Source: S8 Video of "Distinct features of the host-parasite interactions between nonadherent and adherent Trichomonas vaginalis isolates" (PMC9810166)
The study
The authors compare two isolates of this flagellated parasite, T1 (nonadherent) and TH17 (adherent), in culture with human vaginal epithelial cells (hVECs, line VK2/E6E7), using binding assays, electron microscopy and live imaging.

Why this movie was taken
It is part of a test of the axostyle, a microtubule structure of the parasite. TH17 trophozoites were treated with tubulin polymerization inhibitor II (TPI; 20 µM for 2 h in the methods, 10 µM in the results) and co-cultured with hVECs. Single panel: greyscale transmitted light (probably DIC) with a blue overlay. Blue is not explained in the caption; it is probably the DNA dye Hoechst 33342, which the paper uses to label trophozoites for live imaging, although its methods mention CFSE. No label tells parasites from hVECs. Stated rate 1 frame per 30 s over 1 h; the file has more distinct frames than this implies, so timing per frame is unsure. No clock or scale bar. The corner logo is from video-editing software.

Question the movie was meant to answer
How do TPI-treated TH17 parasites behave in the presence of hVECs, including their shape, movement and any contact with other cells?

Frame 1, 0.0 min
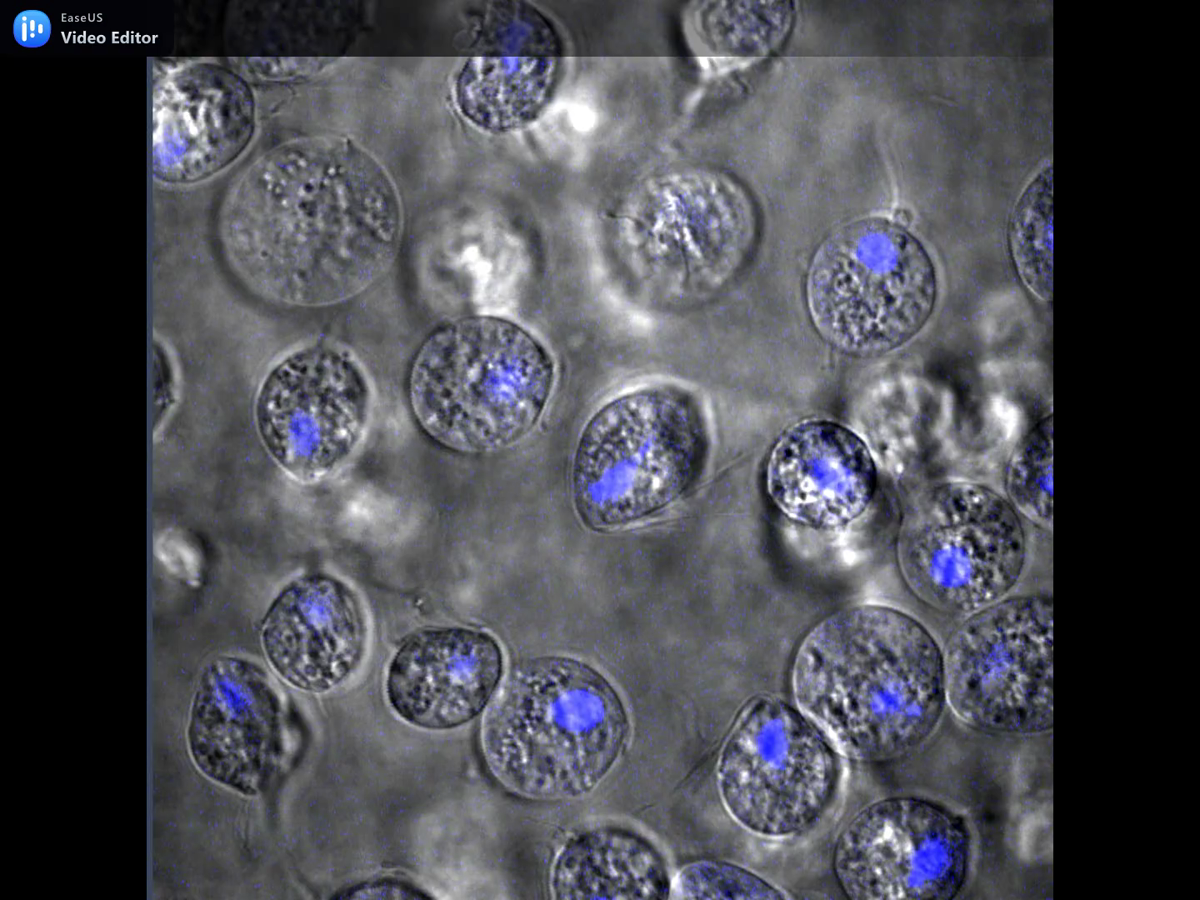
Trichomonas vaginalis is a single-celled parasite that swims with four free anterior flagella and a recurrent one running along an undulating membrane. Its axostyle, a rolled sheet of microtubules, normally runs from near the nucleus through the cell and projects from the rear as a stiff tip. In other work, adherent isolates flatten into amoeboid forms, a change that depends largely on actin (PMC10434240). Here TPI challenges the microtubules, testing whether TH17 parasites can hold their shape, move and make contact without a normal axostyle.

At the start, most cells are rounded or ovoid and none is clearly spread. Several carry fine, flagellum-like filaments, which mark them as trophozoites and suggest that not all microtubule structures have been lost; stable flagella often resist such drugs, and the axostyle is also described as built of stable microtubules (PMC13071381). In one round cell the compact, probably Hoechst-stained nucleus sits just beneath the filament base, as expected at the anterior pole. A few cells still taper at one end, but no axostyle tip can be identified with confidence. In the study's movie of untreated TH17 with hVECs, a tear-shaped parasite stays moored to a host cell by a rear stalk; no such stalk shows here, though one frame cannot credit that to TPI.

The large, pale round cell lacking clear nuclear signal may be swollen, damaged or an hVEC. Some neighbours abut, though a still frame cannot distinguish adhesion from crowding.

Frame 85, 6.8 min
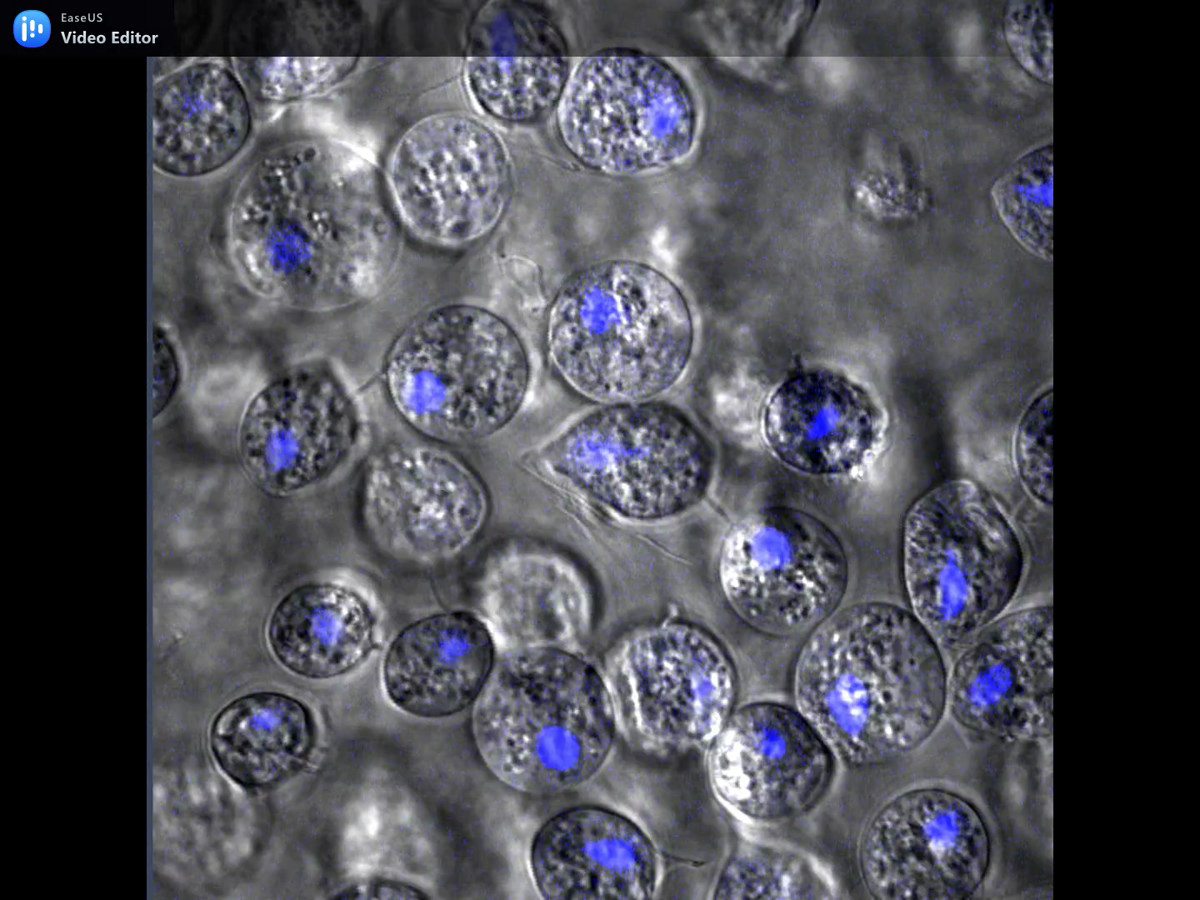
The parasites still generate force: several turn almost on the spot while others travel. The larger, right-hand member of the abutting pair in the lower cluster swings its nucleus from the upper side to the lower side while the cell barely moves, and a round cell farther up turns similarly. The filament-bearing round cell at upper right turns its nucleus from top to bottom within the first minute, then moves off. Flagellar beating probably drives this, since fine filaments persist, though drift and flow could contribute.

The lower pair stays together as one partner turns, so their contact may be loose or rotationally free rather than firmly anchored. Other cells relocate, and more enter focus, probably by settling or swimming, increasing crowding.

The central cell looks rounder at 3.4 min, then tapered again, with filaments beside its pointed, nucleus-bearing end. Reorientation could explain this without reshaping. No cell clearly flattens into an amoeboid form.

The large pale cell shows nuclear signal among its granules from about 5.8 min, sharp by 6.4 min. This weakens my suggestion that it lacked a nucleus: one could have rolled into focus, although a blurred body crossing the cell just before could instead have supplied it.

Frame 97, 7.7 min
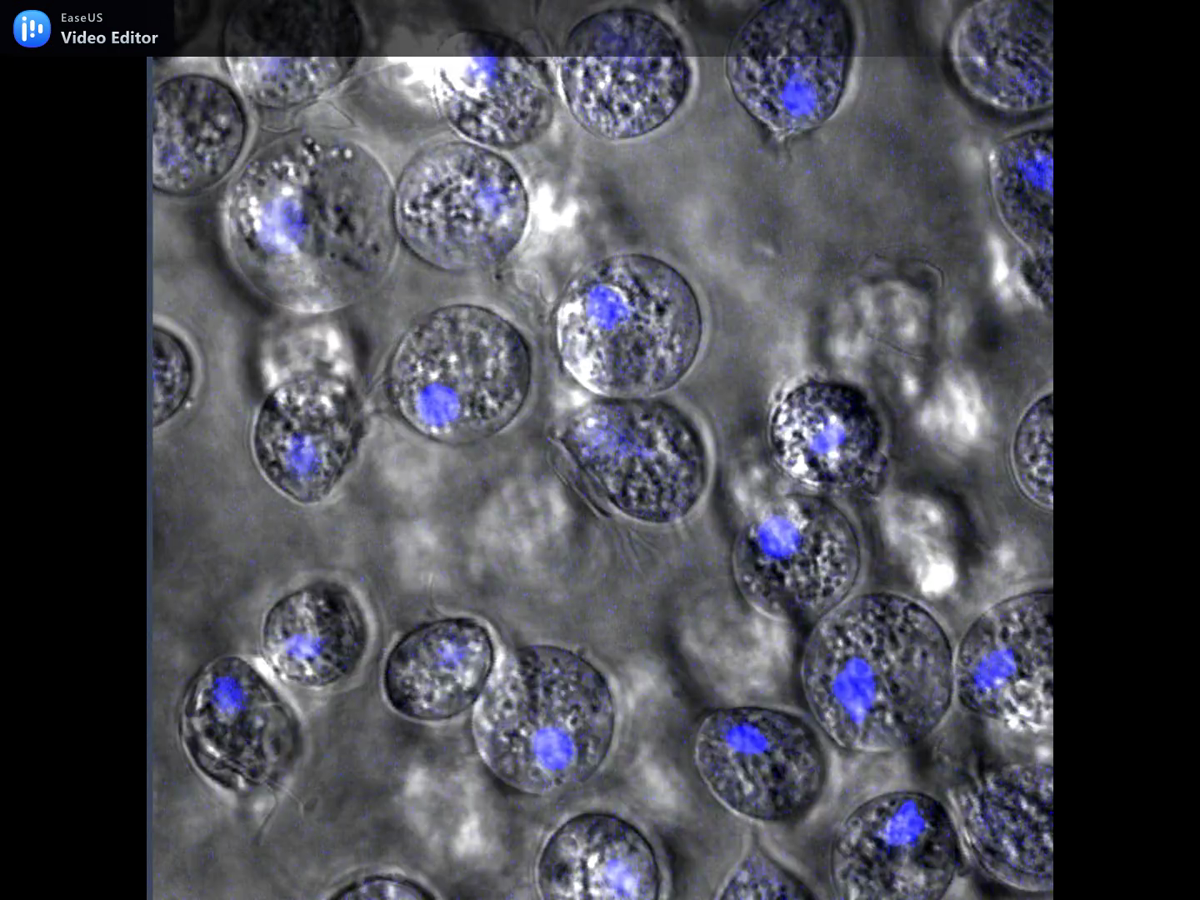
The trophozoites now behave as two groups: some hold their places while others come and go past them. The tapered cell beside the large round cell of the right-hand cluster moves away and is lost from focus, and the ridged cell left of that cluster also leaves. Because their neighbours barely shift, flagellar swimming explains this better than bulk flow, although settled cells may resist flow.

The lower pair and the right-hand cluster persist, which suggests weak adhesion or simply resting on the same surface. Passing cells form no clear lasting attachment.

The central cell loses its pointed outline as its nuclear signal fades and spreads, yet its filaments remain, so tilting out of focus is likelier than loss of the nucleus. No cell flattens into an amoeboid form.

The large pale cell keeps its nuclear signal throughout, making a nucleus of its own more likely; it could still be an hVEC or a swollen parasite.

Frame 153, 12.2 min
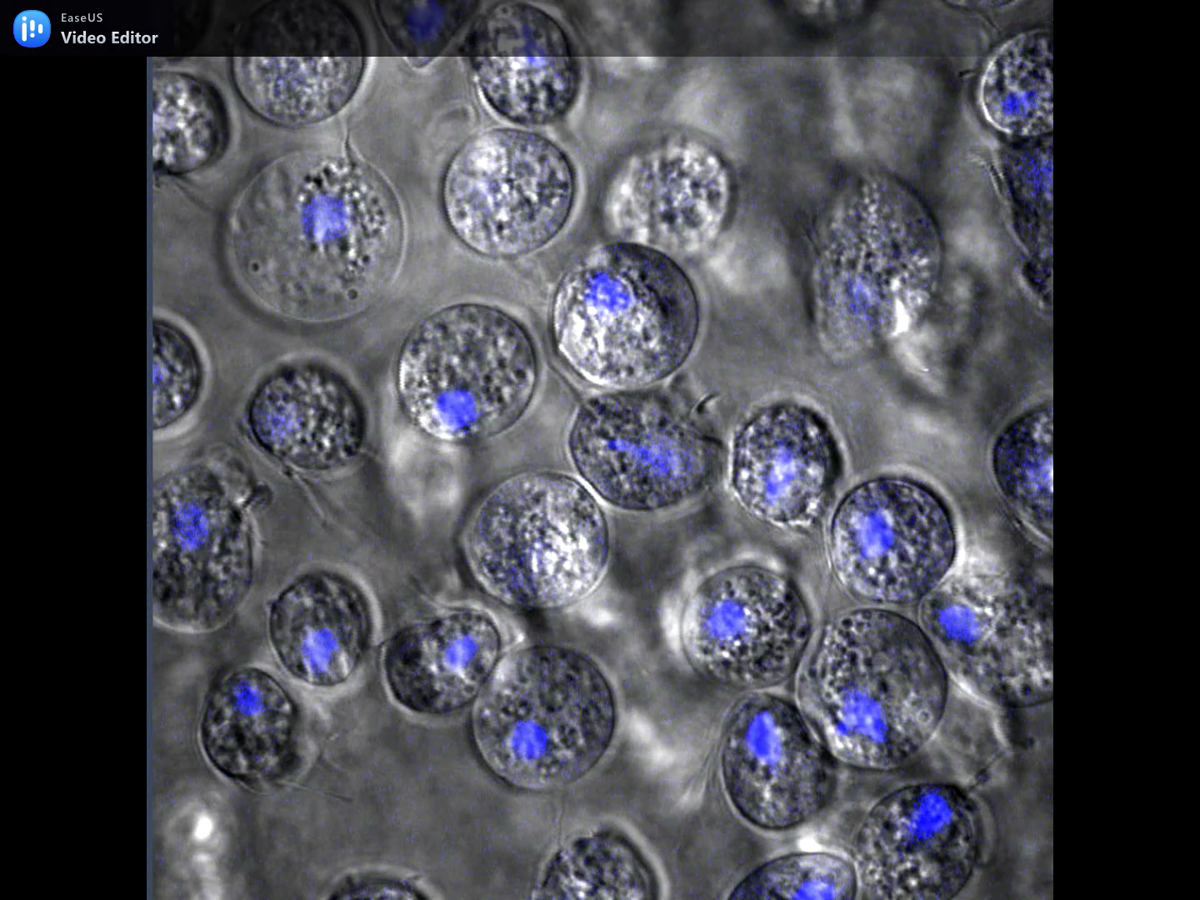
The microtubule-challenged trophozoites still turn and swim, and their new contacts range from seconds to minutes. A tapered cell draws beside the small dark cell of the right-hand cluster at 8.4 min and is already blurring out of focus at 8.5 min; a round visitor rests against the cluster from about 9.2 to 10.1 min, then moves off. A third parasite rises into focus between the cluster's members by 11.4 min and is still there at 12.2 min. Residents such as the lower pair persist, so weak adhesion or shared settling remains possible. No cell visibly flattens.

The central parasite pivots beneath its large round neighbour until its filaments lie on the opposite side. Flagellar beating probably drives this, and the contact evidently allows rotation. Its nuclear signal stays streaked and diffuse through several orientations, which weakens my tilt explanation; an altered nucleus is possible, but its cause is unknown.

In the large pale cell, the nucleus shifts and ends up alongside gathered granules, leaving much of the interior clear. Whole-cell rolling or internal rearrangement could do this. The confined cytoplasm fits a swollen, damaged cell, but the fine filament at its edge could belong to a neighbour, so its identity stays open.

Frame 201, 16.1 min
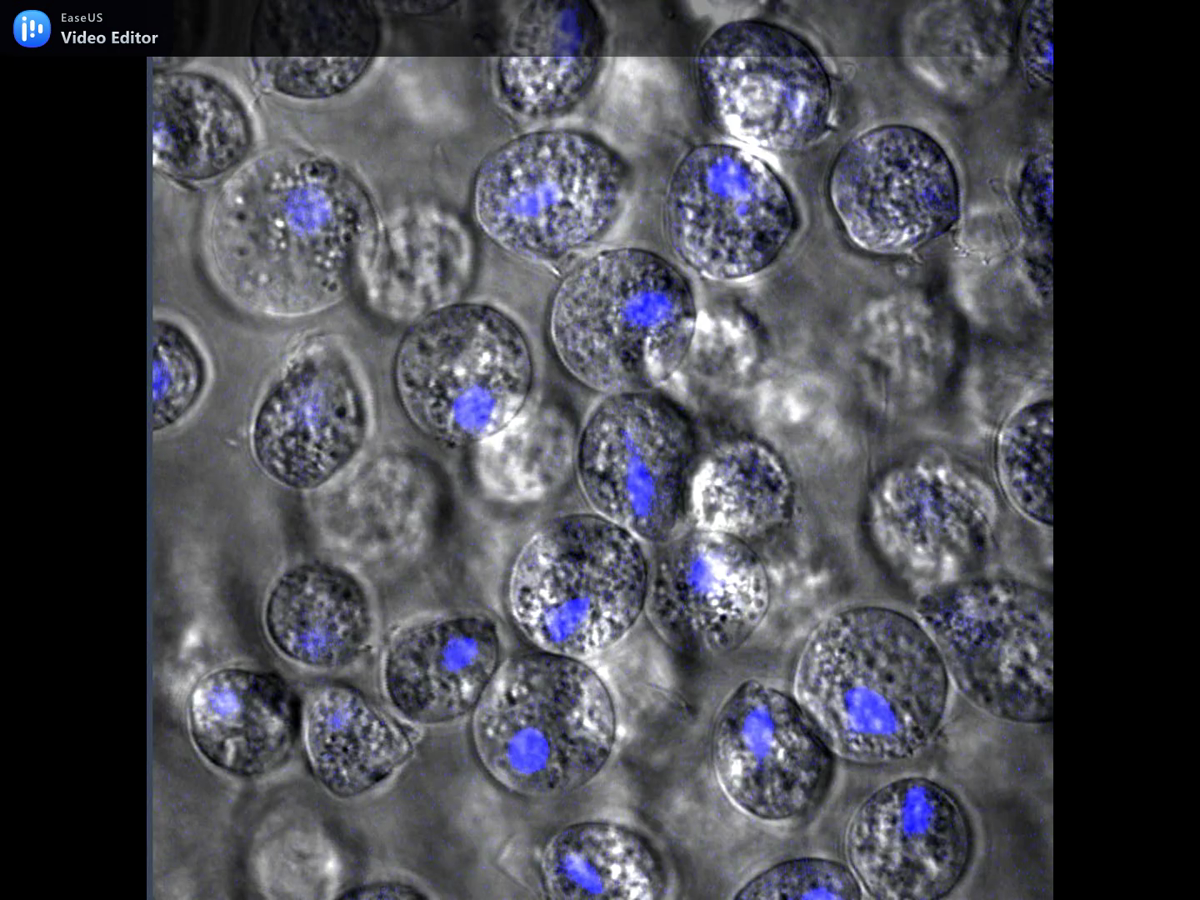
The trophozoites keep trading places, but one new contact now lasts. The round parasite below the central cell comes to rest against the lower pair by 12.9 min and is still there at 16.1 min, forming a chain. Adhesion or simple settling could hold it there. The right-hand cluster meanwhile dissolves: its small dark cell moves against the central parasite by about 13.8 min and is out of focus by 14.6 min, and its round newcomer follows the same way and is gone by 15.4 min. No cell flattens.

The central parasite turns repeatedly, and its nucleus proves to be drawn out into a sharp taper that can look compact from another angle. This corrects my description of a diffuse nucleus. When filaments are visible at one end, the taper points away from them, roughly along the axostyle's usual course. The round newcomer's nucleus also looks streaked for a moment as it turns. Residual microtubules might stretch such nuclei, but neither that nor division or a TPI effect can be shown.

In the large pale cell, the granules keep a crescent around one side of the nucleus, only loosening slightly by 16.1 min. Nucleus and granules hold together, so this cell neither rolls far nor mixes its contents freely here.

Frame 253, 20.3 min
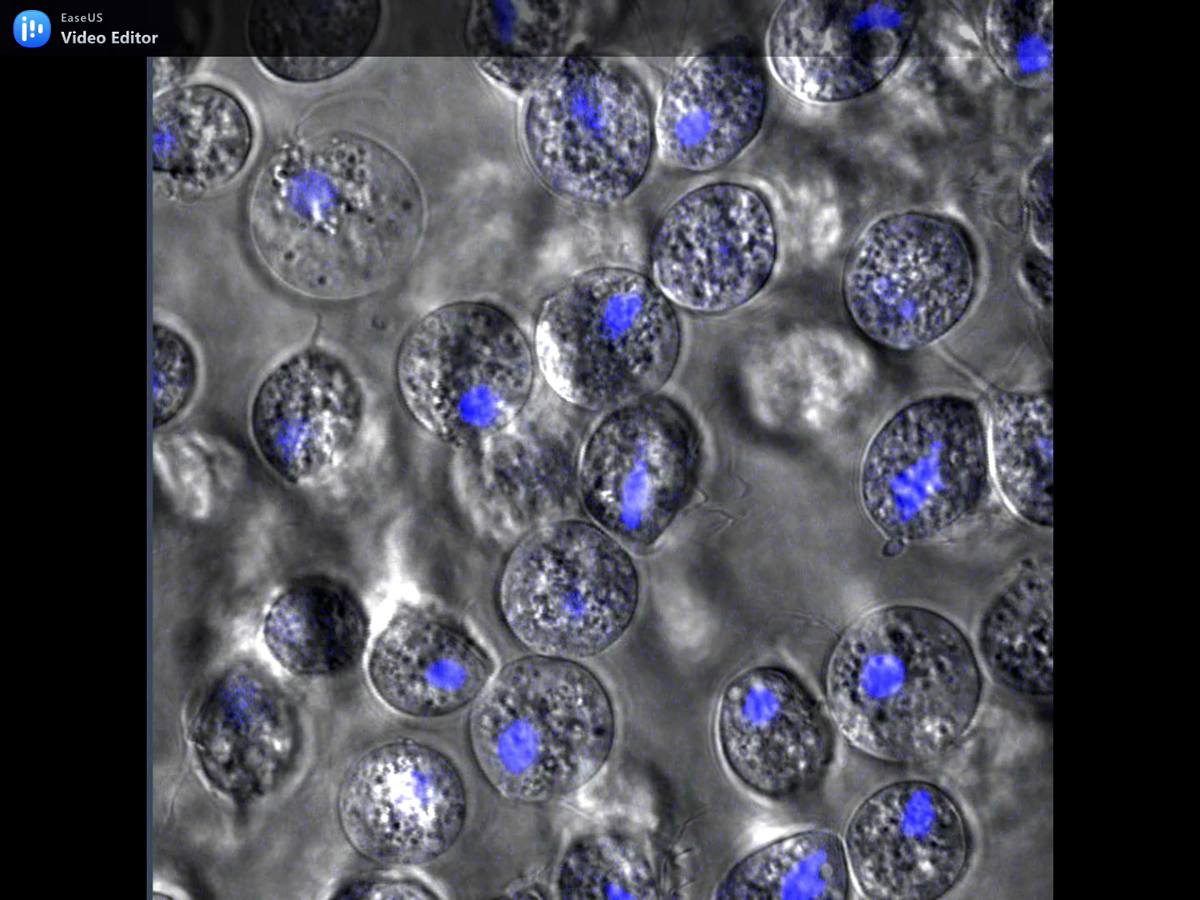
The trophozoites' contacts build up slowly: the chain gains two members while passing parasites still come and go. The round parasite to its left meets the chain's large upper cell by about 18.9 min, and another moves down from the upper group, reaching it by 19.5 min. Both remain in contact at 20.3 min. Weak adhesion or packing of settled cells could explain this. The right-hand pair also stays joined as its larger member shifts and rotates.

The central parasite keeps its drawn-out nucleus, and another passing cell shows a similar streak, so the shape is not unique to one cell; its cause remains unknown.

The small tapered parasite below the large pale cell carries a thin, nearly straight projection opposite its nucleus from 18.8 to 19.8 min. It keeps its place on the cell throughout, which makes it a good candidate axostyle tip and would mean TPI had not abolished the structure, but a flagellum could look similar. By 20.1 min the cell has turned, and the projection is no longer seen. A parasite farther right bears a small knob, perhaps a membrane bleb. No cell flattens.

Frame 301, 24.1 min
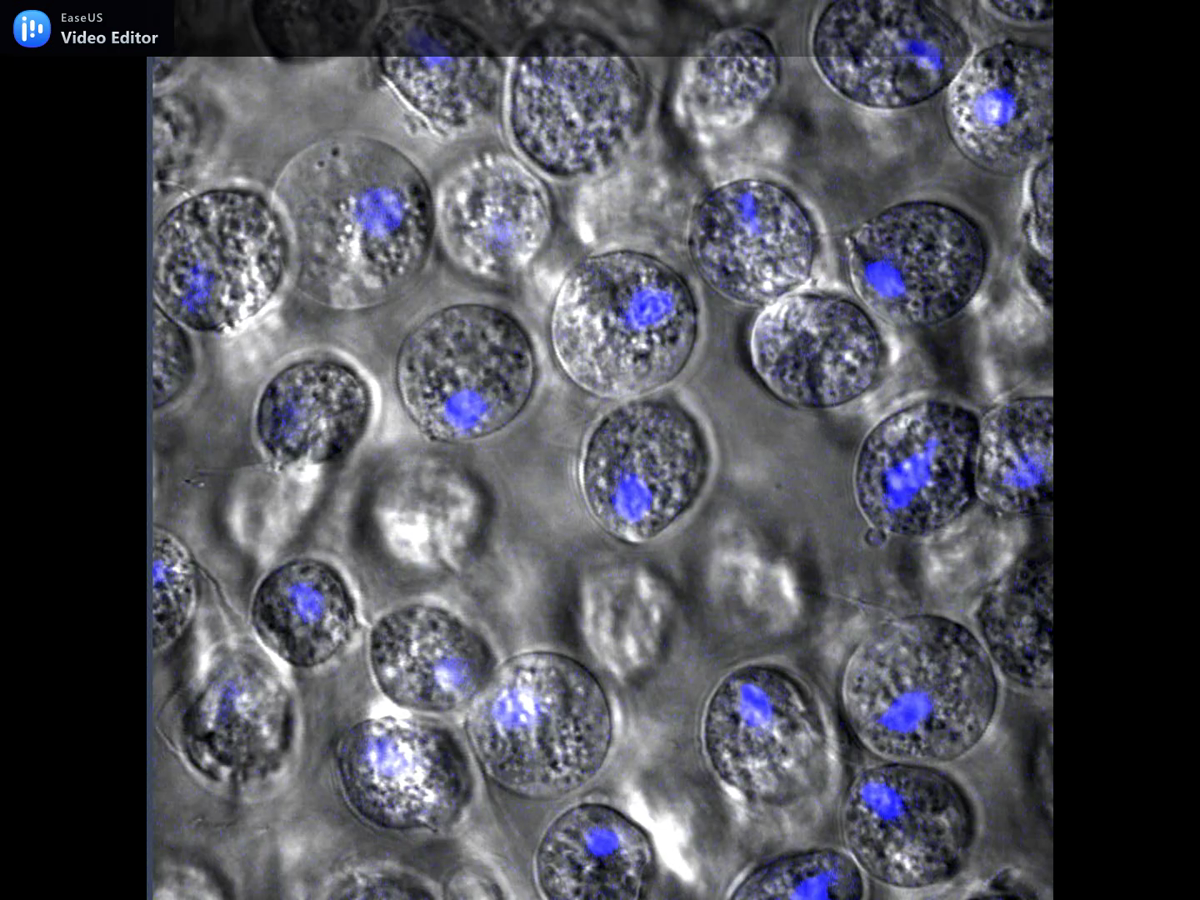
The trophozoites' multicell chain comes apart, so its contacts are reversible even after lasting several minutes. The round parasite linking the central cell to the lower pair parts from the central cell at about 21.7 min, slides against the small ovoid parasite on the right by 22.2 min, and fades from focus by 22.7 min, probably by flagellar swimming. The left and upper-right members also separate from the large upper cell. The lower pair shows a narrow gap at 22.2 min, then closes again, while the right-hand pair parts. These losses favour weak adhesion or resting together over firm attachment. No cell flattens.

The central parasite's nucleus becomes compact as its linking neighbour leaves and stays so. Rotation remains the simplest explanation, though release from a stretched shape is possible.

In the large pale cell, nucleus and granules shift together toward the opposite side, supporting rolling and a nucleus of its own. The small knob persists on its parasite, fitting a bleb still attached to the membrane. The parasite with the candidate axostyle tip keeps turning; at 23.3 min a short point briefly shows opposite its nucleus, with filaments near the nuclear end, where a rear tip belongs. One glimpse keeps the axostyle reading open without settling it.

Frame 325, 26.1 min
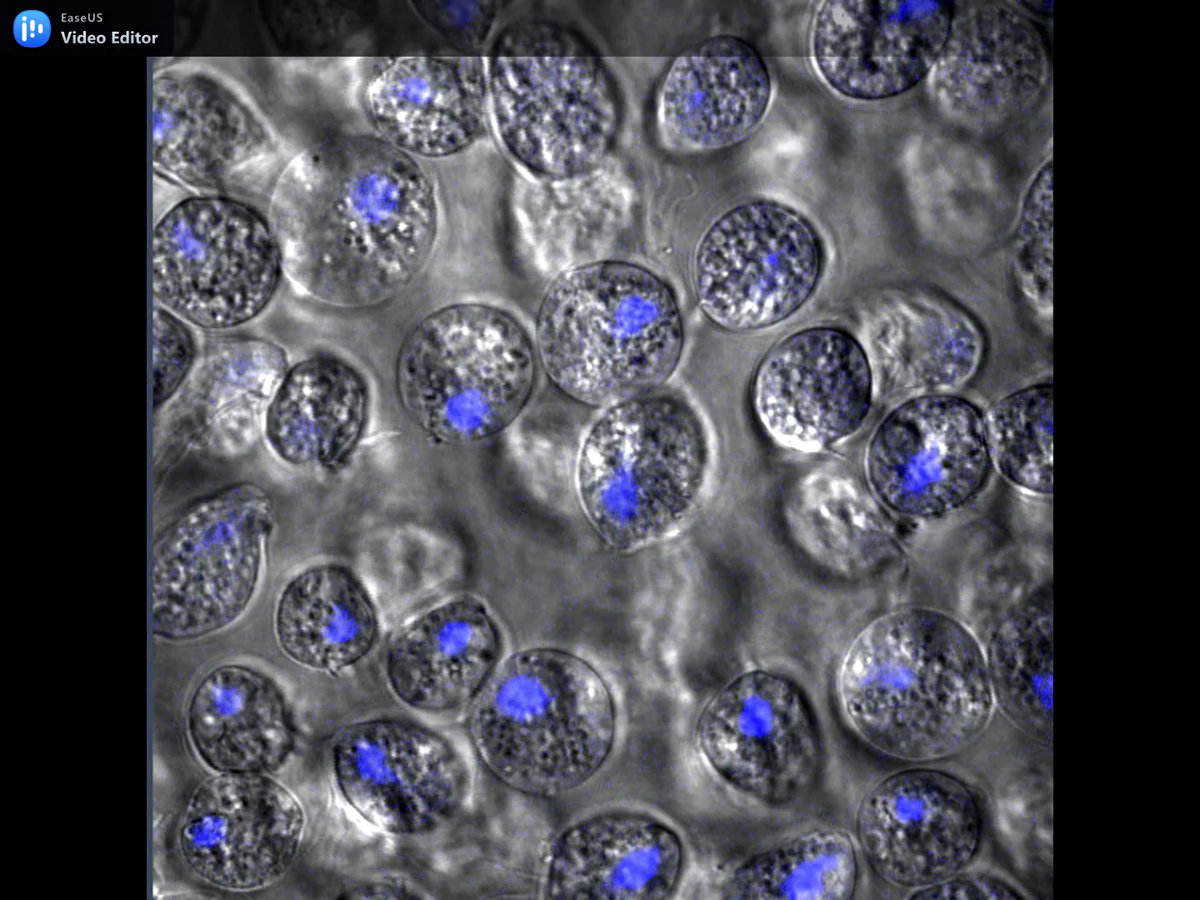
The TPI-treated trophozoites still turn strongly while in contact. The small parasite beside the large round cell of the lower cluster sweeps its nucleus from the side facing that neighbour, along its lower edge, then up its far side to the top, roughly three-quarters of a turn in about 2 min. A pointed pole travels close to the nucleus, so the whole cell probably rotates, driven by flagella near that pole. The large cell's nucleus hardly moves, so they are not rigidly joined and simple bulk flow is a poor explanation.

Contacts keep forming: the large upper cell drifts back against its left neighbour, and two newcomers come to rest together at lower left. The parasite above the knob-bearing cell nears it, then slips out of focus. Weak adhesion or crowding could explain these meetings.

One arriving parasite is elongated with a bent, pointed end near its nucleus. This shows that not all cells are rounded, but it does not identify an axostyle, since that tip normally projects from the rear. No cell clearly flattens.

